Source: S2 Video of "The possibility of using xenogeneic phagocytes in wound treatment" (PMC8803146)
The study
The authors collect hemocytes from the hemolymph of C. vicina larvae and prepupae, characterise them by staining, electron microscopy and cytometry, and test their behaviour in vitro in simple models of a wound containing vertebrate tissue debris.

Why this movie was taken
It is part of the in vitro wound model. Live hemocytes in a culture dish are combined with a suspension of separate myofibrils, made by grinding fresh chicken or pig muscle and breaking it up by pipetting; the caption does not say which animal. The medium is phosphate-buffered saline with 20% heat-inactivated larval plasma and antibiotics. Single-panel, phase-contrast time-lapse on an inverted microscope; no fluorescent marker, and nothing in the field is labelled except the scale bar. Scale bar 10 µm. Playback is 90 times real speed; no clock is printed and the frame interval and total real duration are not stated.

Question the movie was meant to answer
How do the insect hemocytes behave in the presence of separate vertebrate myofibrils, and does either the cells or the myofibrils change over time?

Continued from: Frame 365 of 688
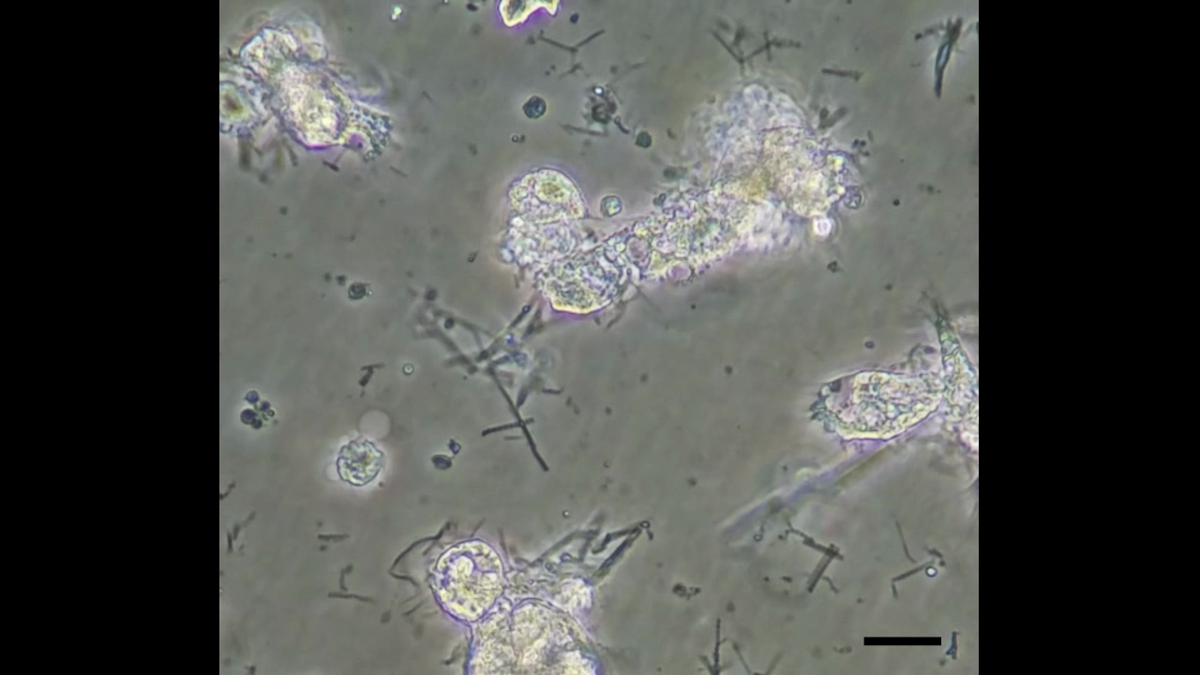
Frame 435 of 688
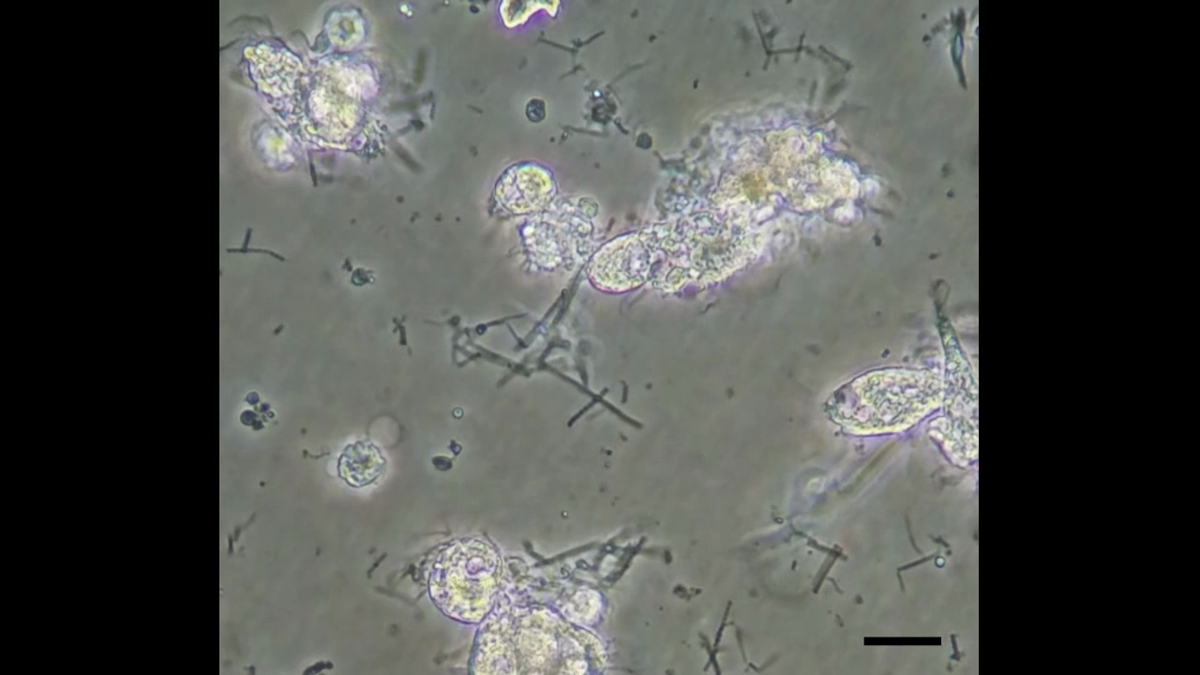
The hemocytes now hand a cell from one group to another. The trio's lower cell stays pressed to the tapered cell's end, moves about 7 µm toward the large clump and becomes the chain's smooth, rounded tip. Its pale granular partner follows only about 2 µm, so their contact thins to a neck, probably because adhesion and contraction are stronger on the chain's side. The trio's upper cell rounds from a dome into a sphere, narrowing its contact with the granular partner, as cortical tension overcoming adhesion would do. The rod network stays anchored at the thinning neck. Loose rods drift broadly the same way, so flow may help, but a small round body moves about 3 µm against that drift to the granular partner, favouring a tether.

A round cell appears above the upper-left clump, its origin hidden by focus. The cell that had entered from the field's edge touches the clump and late on is drawn about 4 µm beneath its margin.

Beside the oval hemocyte, the curved strand collapses into dark debris against the margin, consistent with capture. The fringed hemocyte loses most debris at its free tip; uptake, release and defocus remain possible. In-focus rods stay sharp, without clear digestion.

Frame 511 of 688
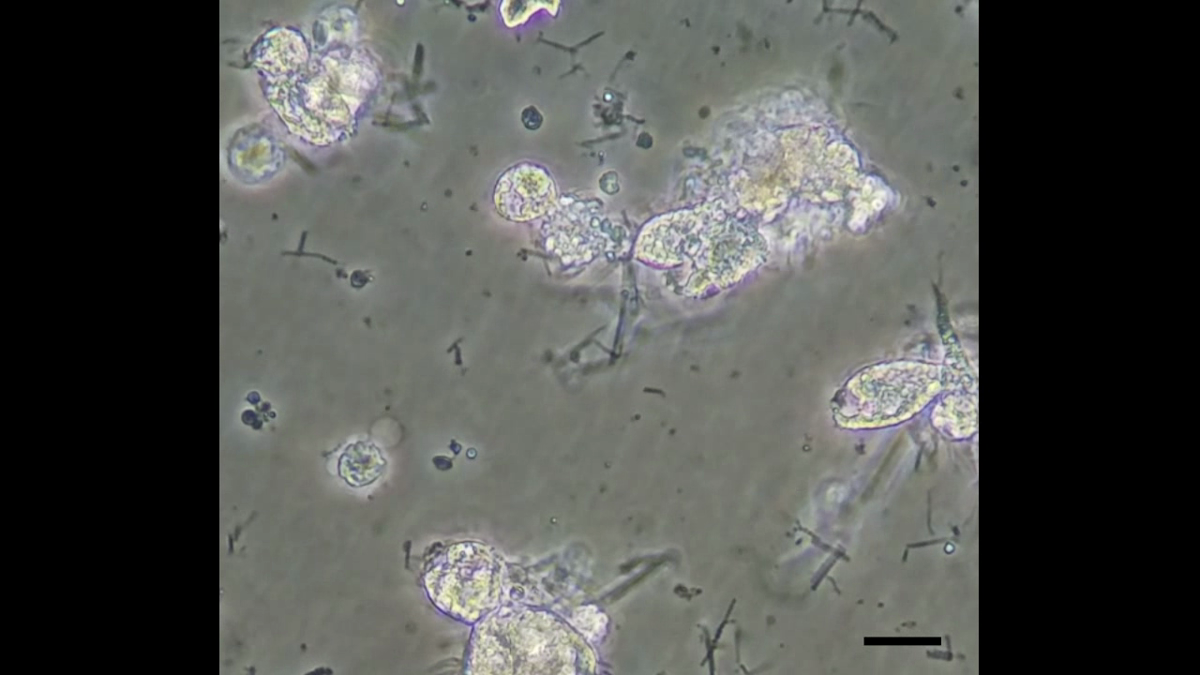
The hemocyte chain is now contracted mainly by its large clump. The transferred cell at its tip withdraws steadily by another 6 µm as it and the cells behind it shorten. The granular partner is drawn into a stretched bridge, while its round companion stays put, so tension probably runs through their contacts. The rod network's held end follows the junction and its arms swing beneath it; the long cross-rod leaves focus rather than visibly dissolving. Several loose rods drift about 7 µm the same way, so flow probably adds to this movement. The small round body now separates from the granular partner, weakening my tether reading.

At the large clump's far end, a bright lobe bulges out and pale material spreads below the core, perhaps squeezed out by contraction, or as blebs from stressed cells. The round cell drawn under the upper-left clump's margin swings back out by about 3 µm, against the drift, with its outline intact. It came from the field's edge, so this shows an adhesion loosening and says nothing about the cells covered earlier. Rods in focus stay sharp, without clear digestion.

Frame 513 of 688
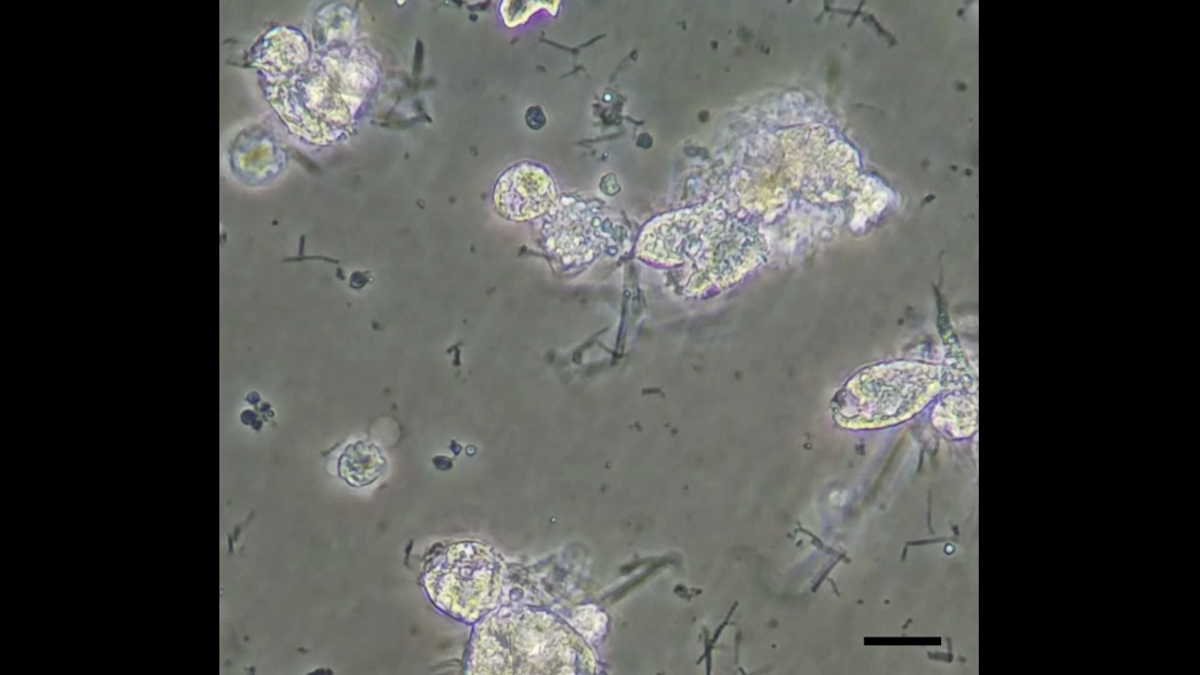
The hemocytes hold their contacts but do not visibly advance. Probably only seconds have passed, and their actomyosin-driven shortening is too slow to show over so short a time. The transferred cell at the chain's tip, the stretched granular partner and the junction between them keep their shape. The bright lobe and pale material on the large clump neither grow nor retract, so this step cannot separate squeezing-out from blebbing.

Only the loose debris moves: small granules shuffle in different directions, and a short free rod between the middle chain and the fringed hemocyte changes tilt slightly, as in Brownian motion. The cell-held rod network stays almost still, which fits anchorage, although its larger size alone would also damp such jitter. The free rods can therefore still move and are not all stuck to the dish, and those in focus show no digestion.

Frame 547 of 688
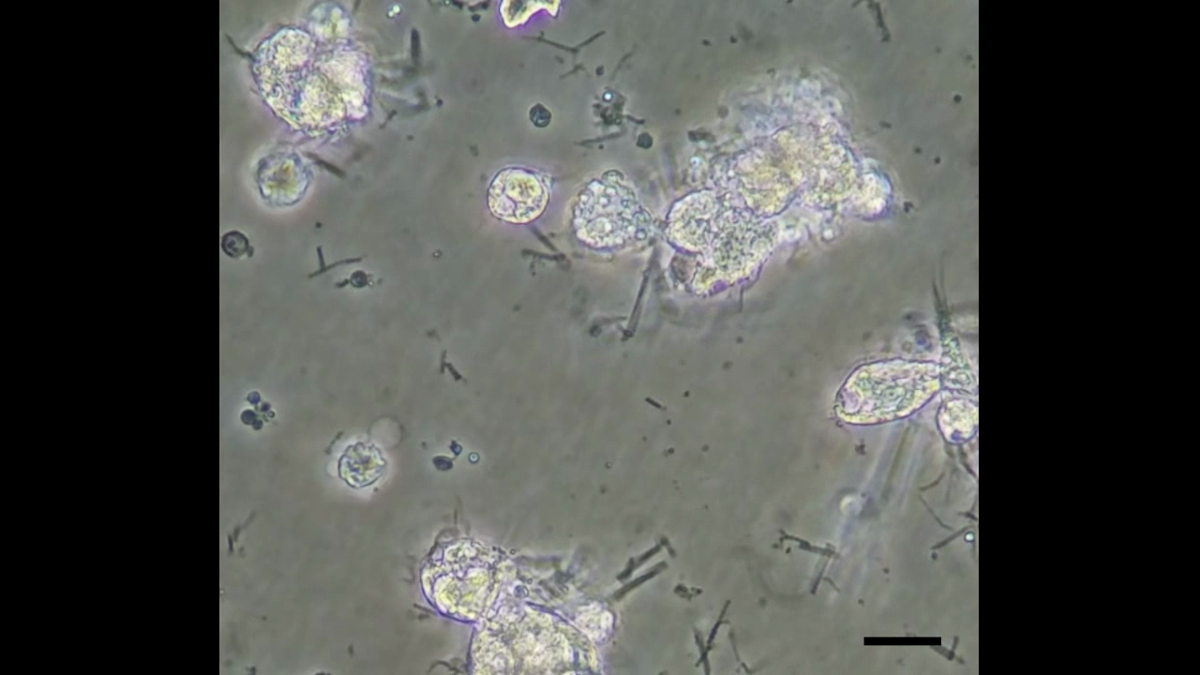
The granular partner has now lost its round companion. The large clump keeps shortening, the transferred cell at the chain's tip withdraws about another 4 µm, and the granular cell follows while the companion stays almost in place, so their narrowed contact opens early into a gap of about 3 µm. Tension probably exceeded adhesion there, while the junction with the tip cell held. Freed on one side, the granular cell turns from a stretched bridge into a near-sphere, as expected when cortical tension is no longer opposed. It meets the small round body again, apparently by moving against it.

The rod network's held end travels with the surviving neck, its long rod still sharp. Near the broken contact, one rod stays with its end at the companion's lower edge and others remain outside.

In the upper-left clump, a protruding sphere flattens into a smoother mass. The round cell beside it now shifts about 4 µm, much like nearby loose rods, so flow may be carrying it. Beside the lowest clump, a bundle resolves into two separate rods, so they were gathered, not digested.

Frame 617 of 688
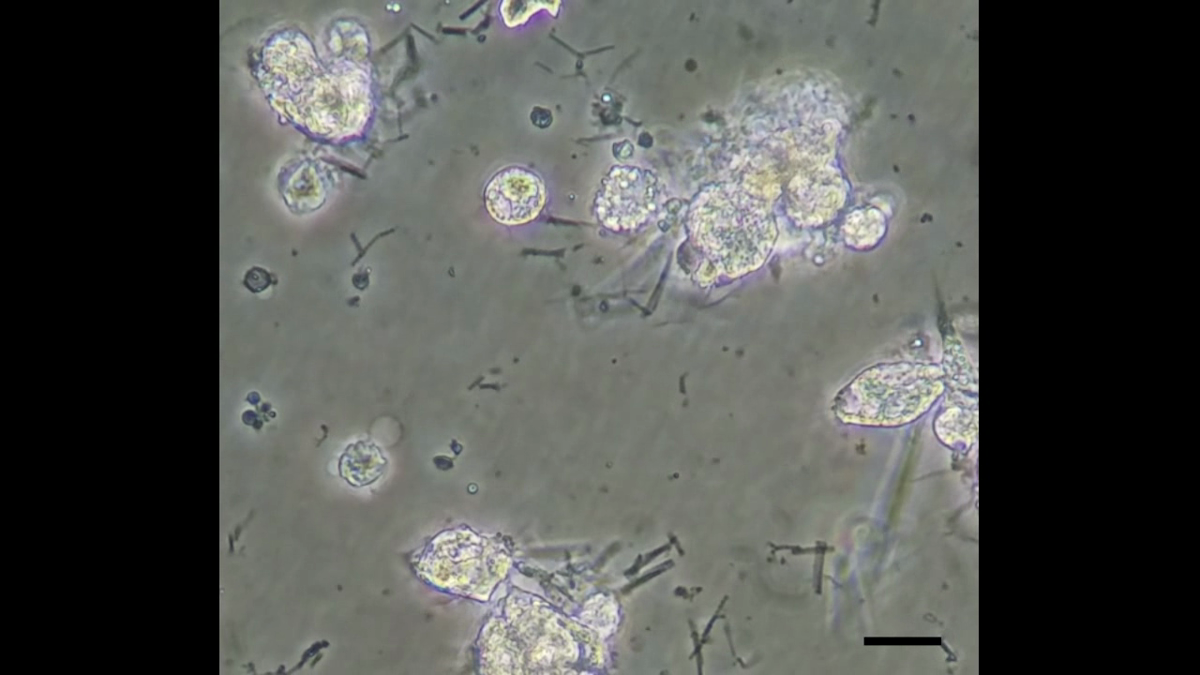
The hemocytes now round up individually while keeping narrow contacts, so the clumps look like packed, tense cells rather than fused masses. In the large clump, the bright end lobe rounds early into a smooth sphere about 6 µm across, still touching its neighbour. It therefore looks more like a whole cell emerging than the bleb or squeezed-out material I suggested. The transferred tip cell and the lobe behind it, probably the tapered cell, press into one granular globe, and a cleft deepens beside it; a border too thin to resolve may still divide them.

The granular partner moves another 2–3 µm toward this globe and becomes a beaded sphere, its contact reduced to a few small round bodies. Beading could mean vacuoles pressing outward, surface blebs or stress. The small body above it separates again, so that contact is weak.

The rod network stays at the thinned junction and follows it. The oval hemocyte grows angular, its contact with the lowest clump narrowing. Loose rods and the round cell below the upper-left clump drift together, favouring flow. Focused rods remain sharp, without clear digestion.

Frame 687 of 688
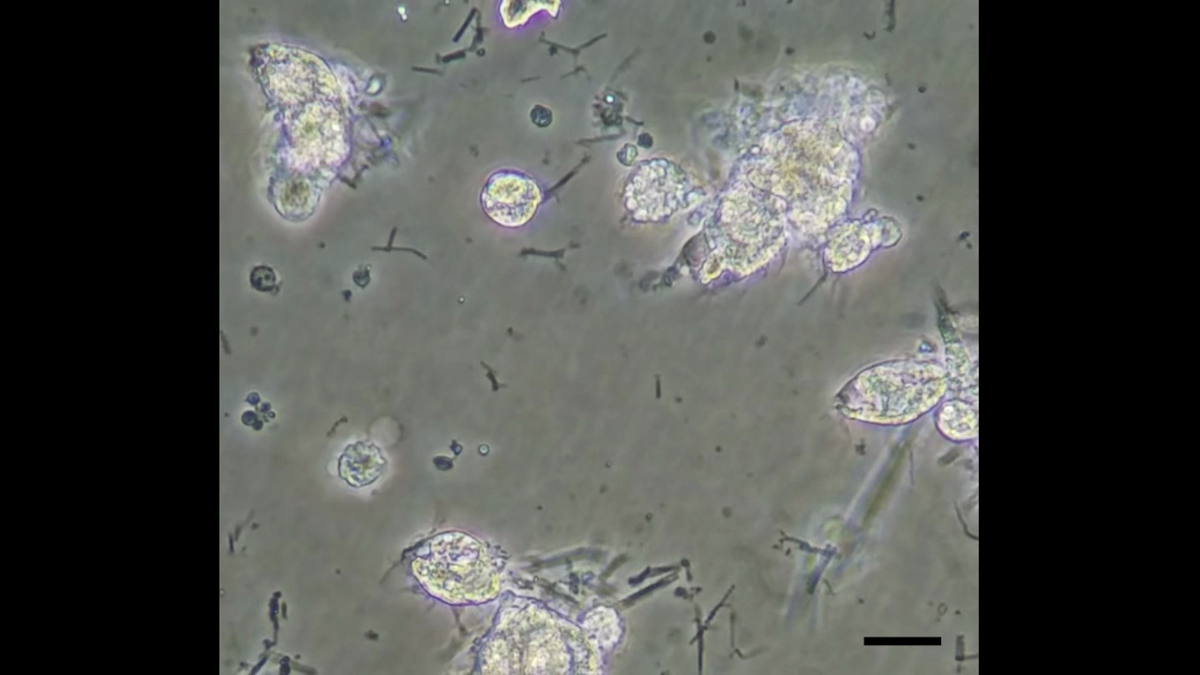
The hemocytes end by pressing back into compact masses and drawing held debris in, so the earlier rounding was a reversible phase. In the large clump, the granular globe flattens against its neighbours, its cleft closes mid-interval, and the beaded partner follows by 3–4 µm. The junction's rod network then collapses late into a short, dark knot against the globe, probably folded by cell-held contacts; some rods may be hidden or out of focus.

The partner's former round companion briefly points toward a rod, then rounds with that rod still at its edge and swung upward, as expected of a one-ended attachment. The upper-left clump elongates and finally meets the round cell below, whose outline persists. A few fine projections still come and go on the oval hemocyte; filopodia or adhering thin rods would look alike.

Many free rods remain sharp. The movie therefore supports capture, bundling and cell aggregation, but shows no clear engulfment or digestion.

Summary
Blowfly hemocytes handled the myofibrils as adhesive debris, gathering rods against their surfaces while pulling on one another. The likely engine is actin-based processes that stick and then shorten by myosin, but neither was visualised. Real times are unknown, so frames serve as times.

By frame 65 a loose bundle had compacted beside the large clump and a rod chain was packed against another cell. By 141 a lobe had pulled in a smooth vacuolated cell, and a free rod lay bundled along the angular hemocyte. From 179 to 323 separate hemocytes converged: the fringed cell joined its neighbour, and the middle group, three cells, towed its rod network by at least 5 µm. By 365 that group's lower cell had joined a chain with the large clump; by 435 it had moved about 7 µm to become the chain's rounded tip. The chain shortened until 547, when its partner's contact with a third cell had broken. Cells rounded by 617, then pressed back together as the network folded into a dark knot by 687.

Steady drift of loose debris after about 323, while some debris stayed fixed to the dish, weakens the case for pulling from slow movement alone.

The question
The movie answers partly. Hemocytes attach to myofibrils, bundle them and aggregate with one another (frames 1–65, 107–141, 323–365, 687), while repeatedly changing shape and sometimes losing contacts (263, 547). Not every cell responds.

The myofibrils change in position and arrangement: free rods become sheaves, hinged networks and knots, and bundles can come apart again (547). Individual rods in focus stay sharp to 687, and one thin free rod measures about 5 µm at both 107 and 435, so visible digestion is not supported over this interval. In the study's companion movie, by contrast, a large striated pig fibre disappears among the gathering hemocytes. Engulfment is unproven here, because uptake, hiding under a cell and loss of focus look alike. Without a cell-free dish or hemocytes alone, the movie cannot show that myofibrils trigger the aggregation, or exclude flow as a contributor.

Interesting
1. The chain behaves as if under tension: it takes a cell from a neighbouring group (323–435), and when the next contact broke (511–547) the stretched granular hemocyte rounded while its companion stayed put. Contractile aggregation could help close a wound plug. I am moderately confident. Compare chains with and without blebbistatin or myofibrils, and cut contacts by laser to measure recoil.

2. Held rods pivot, converge and finally fold (221–687), suggesting hemocytes grip one end and reorganise the scaffold through unresolved tethers. I am fairly sure of attachment, but unsure of its mechanism: cricket granulocytes gather other hemocytes with sticky hairs and extracellular traps [PMC6889498], so the tethers need not be cell processes. Image labelled membrane, F-actin and extracellular DNA by confocal microscopy, offer inert rods of matching size, and use optical tweezers to measure force.

3. The isolated round hemocyte, with a pale sphere beside it, shifts only 2–3 µm and gathers no obvious rods throughout. It might be a different hemocyte type, or inactive or damaged. Identity is uncertain, and few rods lie within its reach. Use viability dye and type-specific staining after filming, then place rods directly against such cells.

